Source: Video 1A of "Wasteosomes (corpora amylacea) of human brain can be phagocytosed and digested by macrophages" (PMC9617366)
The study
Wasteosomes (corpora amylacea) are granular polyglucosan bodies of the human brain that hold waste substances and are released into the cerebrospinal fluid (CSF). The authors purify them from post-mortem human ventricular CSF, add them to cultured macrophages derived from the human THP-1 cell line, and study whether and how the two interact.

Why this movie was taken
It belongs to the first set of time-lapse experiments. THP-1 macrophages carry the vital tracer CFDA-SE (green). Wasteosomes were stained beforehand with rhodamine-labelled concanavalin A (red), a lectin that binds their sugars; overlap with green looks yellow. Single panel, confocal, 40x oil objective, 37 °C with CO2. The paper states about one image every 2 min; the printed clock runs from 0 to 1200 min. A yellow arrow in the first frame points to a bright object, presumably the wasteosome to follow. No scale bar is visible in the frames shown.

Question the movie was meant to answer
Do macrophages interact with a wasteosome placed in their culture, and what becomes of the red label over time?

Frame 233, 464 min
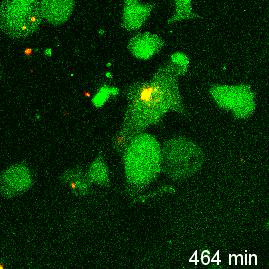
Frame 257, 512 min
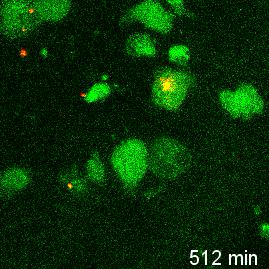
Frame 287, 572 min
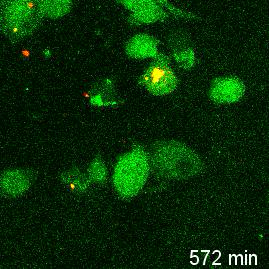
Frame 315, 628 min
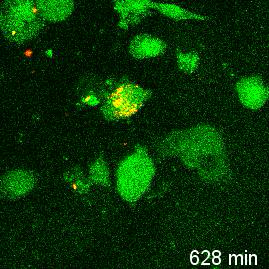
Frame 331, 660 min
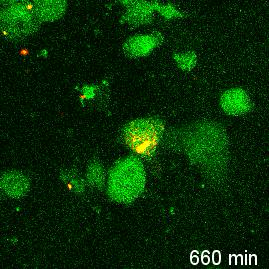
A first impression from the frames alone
Label at a process tip may have been left on the dish after retraction and later re-collected. Seen: a faint concanavalin A patch sits at the tip of the new process at 460-464 min. The process is gone by about 496 min. At 572-628 min a faint free speck lies at nearly the same place in the field, and it is no longer visible once the cargo cell crawls through at about 640 min. Earlier notes treated the tip patch and the speck as unrelated. Inference: the retracting tip could have shed a label-bearing fragment, vesicle or migrasome-like remnant, which would mean local release despite overall retention. A loose particle that the tip happened to touch would look similar, and continuity from 464 to 572 min is not established from the sampled frames.

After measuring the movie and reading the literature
Cell tip left no visible label behind
In this one case a red patch at a macrophage's arm tip withdrew with the arm and left nothing detectable on the dish; the red speck seen nearby about 100 minutes later was a new arrival.

The first reader proposed that a macrophage carrying a labelled wasteosome shed a fragment when a process withdrew, and later re-collected it. Both objects exist; the link between them fails. What could not be tested comes first: without a membrane marker or a full Z series, uptake of any speck is inferred.

The tip patch appears in one process at 460 min, peaks at 464-468 min and is gone by 476-480 min. Its red/green ratio reaches 0.49, against 0.07-0.20 in cytoplasm, so it is not bleed-through. The late speck lies 3.6-5 px away and is above threshold in 15 of 16 images from 572 to 632 min.

Between them the site is empty on average. The detector gives 7.4 ± 0.65 over the 15 images from 508 to 564 min, 36.4 ± 3.6 once the speck is there, and 5.6-7.5 at control sites; reference particles show no focus change. The averaged gap signal is about 8% of the speck's. Three of the 15 images do exceed the threshold, so a far dimmer residue cannot be excluded. The speck's origin is unknown.

The order of events also speaks against shedding. A faint speck had lain ahead of the process since about 184 min, seen in 61 of 69 images. It is lost at 460 min, in the image where the tip first turns red and the cell edge is 3-5 px away. The late speck is likewise lost with the edge 4-6 px away. That is 2 of 2 specks near this one cell; in Video 2A one more, fixed for about 158 frames, is lost as a macrophage passes over. When uncovered later, neither site shows red.

Collection is the likely reading, not a demonstrated one. The tip signal is several times the earlier speck's, that speck was already dimmer in the two images before its loss, and the cell's previous process had red haze at its tip too. Much of the tip label may be the cell's own. That previous process left no visible residue.

The source paper describes the main wasteosome being pulled in but not these specks; Fig. 1A skips both intervals, and Video 1B shows only the end-point. Residue after retraction is known for ~30-nm membrane particles (PMC6750930), and capture by retracting protrusions is known too (PMC6032007). Nothing new is left beyond an unreported detail of this movie.

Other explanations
1. Shed by the tip, persisted, re-collected (first reader). For: 3.6-5 px apart; 3 of 15 gap images above threshold. Against: gap average 8% of the speck's, at control level; later images miss at most one in a row. About 0.03.
2. Shed fragment hidden or out of plane, then returned. For: one plane shown; the ovoid neighbour's edge lay near the site in 241-253. Against: reference particles unchanged; site free of cover from about 255. About 0.05.
3. Tip patch is only the cell's own label; earlier speck lost by coincidence or displaced, not taken up. For: previous process had red haze without an obvious source; tip brighter than speck; speck dimmed in 227-229. Against: the speck was present for about 69 images and goes as the tip reddens. About 0.35; it is compatible with the late speck being a separate arrival.
4. Bleed-through, noise or compression. Against: tip red/green exceeds cytoplasm; objects span consecutive images. Below 0.03.
Source of the late speck: unknown. A single-image red dot at (112,170) in frame 281 shows that loose label passes nearby, but no track links them.

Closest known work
Nearest to the first reader's idea: PMC6750930 (opened). Mouse macrophages leave ~30-nm membrane particles where filopodia and lamellipodia retract. Same: residue after retraction. Differs: tiny membrane fragments seen by SEM, not phagocytosed label; our pixels show no residue.
Nearest to the likely reading: PMC6032007 (opened). Protrusions touch beads and retract them to the cell; it also reviews such capture by macrophages. Differs: RBL-2H3 cells, beads, actin seen directly.
PMC9617366 (opened): the source; a lamellipodium pulls in the main wasteosome. Differs: small specks not mentioned.
Abstracts or openings only: PMC6427835 (protrusions and myelin debris), PMC11473597, PMC9023195, PMC11081009 (migrasomes).
Left as new: nothing beyond an unreported detail of this movie.

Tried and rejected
- Continuity of patch and speck: rejected.
- Focus shift: reference particles steady, including across the earlier speck's loss (A 152.2 to 149.6, B 23.3 to 23.8).
- Bleed-through as tip patch: ratio too high.
- Later red return at the earlier speck's site: average 5.3 in frames 431-500 (controls up to 2.1). Checked image by image: the strong values (up to 58) coincide with the cargo cell covering the site; none stands out in uncovered images.
- Registration by the lower-left particle failed; the upper-left one agreed to about 1 px.
- Spot counts: 1599 low-threshold single detections were mostly noise or edges; the 85 at higher threshold are not all debris. Neither is used as evidence.
- Red-tinted arc in Video 2B: moves and bends, so not counted as a footprint.

